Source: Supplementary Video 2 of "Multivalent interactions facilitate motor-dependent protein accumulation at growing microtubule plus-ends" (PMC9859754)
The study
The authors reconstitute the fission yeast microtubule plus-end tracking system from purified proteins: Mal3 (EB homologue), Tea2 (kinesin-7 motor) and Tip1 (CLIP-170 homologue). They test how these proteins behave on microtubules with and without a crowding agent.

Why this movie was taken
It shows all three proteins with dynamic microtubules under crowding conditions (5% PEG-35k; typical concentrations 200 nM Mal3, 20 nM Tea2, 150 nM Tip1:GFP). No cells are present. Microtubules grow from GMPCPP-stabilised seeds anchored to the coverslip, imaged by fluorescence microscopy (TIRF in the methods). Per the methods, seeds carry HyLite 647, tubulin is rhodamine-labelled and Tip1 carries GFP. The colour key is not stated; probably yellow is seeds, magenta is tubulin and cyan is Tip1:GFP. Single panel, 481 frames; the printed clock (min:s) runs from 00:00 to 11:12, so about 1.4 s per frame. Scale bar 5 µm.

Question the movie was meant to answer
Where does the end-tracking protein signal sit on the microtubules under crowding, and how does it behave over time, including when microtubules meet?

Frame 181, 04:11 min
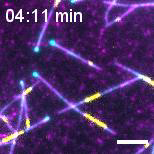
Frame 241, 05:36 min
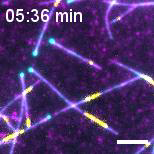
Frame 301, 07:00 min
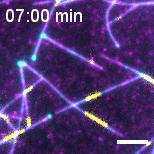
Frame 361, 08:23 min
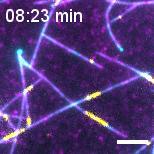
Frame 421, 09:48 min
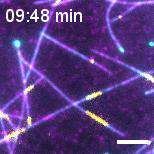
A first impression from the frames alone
Winner-takes-all: successive Tip1 handovers funnel material onto one plus end. Seen: Tip1 probably passes to the short left-hand microtubule (about 03:55-04:05). Its cap then meets the second microtubule's cap (about 06:28-07:00). The central body runs along the facing microtubule into that tip's spot (07:14-07:41), and the merged body runs along the second microtubule into the shared cap (07:55-09:06). One end finishes with a very large sphere and the donors keep little or nothing. Inference: each new contact offers a lattice leading to another plus end, so Tea2 walking plus cohesion could coarsen Tip1 by directed transport along the network, unlike diffusive ripening of free droplets. The geometry would decide the recipient.

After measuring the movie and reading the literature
Protein droplets merge onto one microtubule tip
When microtubules in a dish touch, protein droplets on their tips can run along the touched filament and merge, so four neighbouring droplets became one, but a fifth ran the other way, so this is a local effect and not one winner for the whole network.

First, what came out against the claim. Donor loss does not match recipient gain in the displayed signal: 69% recovered in one transfer, 41% in the other. Large bodies are clipped, so this cannot settle conservation. The first claimed handover shows no donor loss. And one of five clear contacts sends its droplet away from the supposed winner.

A growing microtubule in this assay carries a Tip1 droplet at its plus end. The reader proposed that contacts funnel all droplets onto one end. In this field 3 of 5 clear contacts do so. The left and second tips met and their droplets became one. The central droplet met the side of the facing microtubule, drew into a streak and ran to that tip at 0.11-0.12 µm/s. The combined body paused at the next crossing and streamed into the shared droplet; its speed depends on the method, 0.03-0.14 µm/s, so I claim none. Caps in this network fell from five to one between frames 251 and 361, but the fifth was not absorbed by the winner: it ran right along another filament. The fifth contact, at right, is hidden by a seed. Later Tip1 partly passed the crossing, and some then climbed toward the winner.

What is seen is direction: 3 of 3 streaming transfers left one way only, toward the recipient's capped end, with little change on the other side. That lattice polarity decides and that Tea2 drives it are inferences; polarity was not marked and no motor-dead control exists here. Droplet size cannot be tested, since the droplets were alike at contact.

The main events are already published. Fig 1h is the same pair of transfers ending in one sphere, and the text describes transfer, spreading, transport and merging. The paper measured 47 droplets at a median 0.12 µm/s, and a reviewer noted the one-sided wetting. The model in Fig 6 has one lattice and no crossings. The nearest other paper I opened proposes Ostwald ripening to explain one Kar9 body per yeast cell. What is left is small: a count of caps and a droplet that goes elsewhere, which turns 'winner-takes-all' into local sorting.

The other movies cannot test this. One tip seemed to grow three to four times faster after losing its droplet; that is a lead from one case. Unclipped GFP data over many polarity-marked contacts, with inactive Tea2, would decide the rest.

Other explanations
1. Passive wetting plus fusion, no motor. For: spreading streak, round final body, a pause at the crossing, and a slow second transfer. Against: 3 of 3 one-sided; Reviewer 2 noted one-sided wetting in Fig 1h and suggested it is partly motor-driven. About 12% as main driver; not excluded without motor-dead Tea2.
2. Diffusive (Ostwald) ripening through solution. For: one large body at the end. Against: donors persist until contact and then leave along a visible lattice path. About 2%.
3. Independent turnover: donors dissolve while the winner feeds from its own lattice. For: the incomplete displayed balance; the left cap was already ramping. Against: kymograph ridges join donor to recipient, and the winner steps up by 2.3k on arrival. About 5% for the transfers, about 50% for the first handover.
4. Overlap, focus or clipping. Explains part of the failed balance and inflates apparent sizes; it does not create moving streaks. About 1%.

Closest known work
PMC9859754 (source, opened): same events, field and direction. It does not count caps, discuss the lower-left droplet leaving the other way, or give a network reading; those small points are what is left.
PMC9859758 (opened): nearest other paper. Kar9 puncta in yeast fuse more often than they split, and Ostwald ripening is proposed to explain one body per cell. Same outcome; differs in being in cells and in the diffusive mechanism rather than visible transport along a contacted lattice.
PMC8664194 (opened): CLIP-170 patches fuse and split in cells; no tip-to-tip relay in the passages read.
PMC6200392 (abstract only): PRC1/Kif4A end-tags collide and stall.
PMC4046564 (abstract only): kinesin delivers dynein to plus ends.
8 searches of open titles and abstracts found no motor-directed droplet coarsening over a network; a limited search.

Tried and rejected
Mass balance: run twice, came out short (69% and 41%), not decisive because of clipping. First blob counter missed visible bodies; its zeros were discarded. First centroid speeds were pulled by static signal. Second-transfer speed varies by method (0.03-0.14 µm/s), so no value is claimed. Tubulin dip under droplets: clipping would create it. First-handover zone test: negative for donor loss. Claim that the smallest body won: withdrawn, because bodies were about equal at contact. Claim that the right-hand droplet stalls at the seed: withdrawn as a count against the winner, because seed signal and clipping (12-15% of pixels) hide what happens there. The facing-front fit of 3.23 µm/min includes late points where the front ran into the seed region.

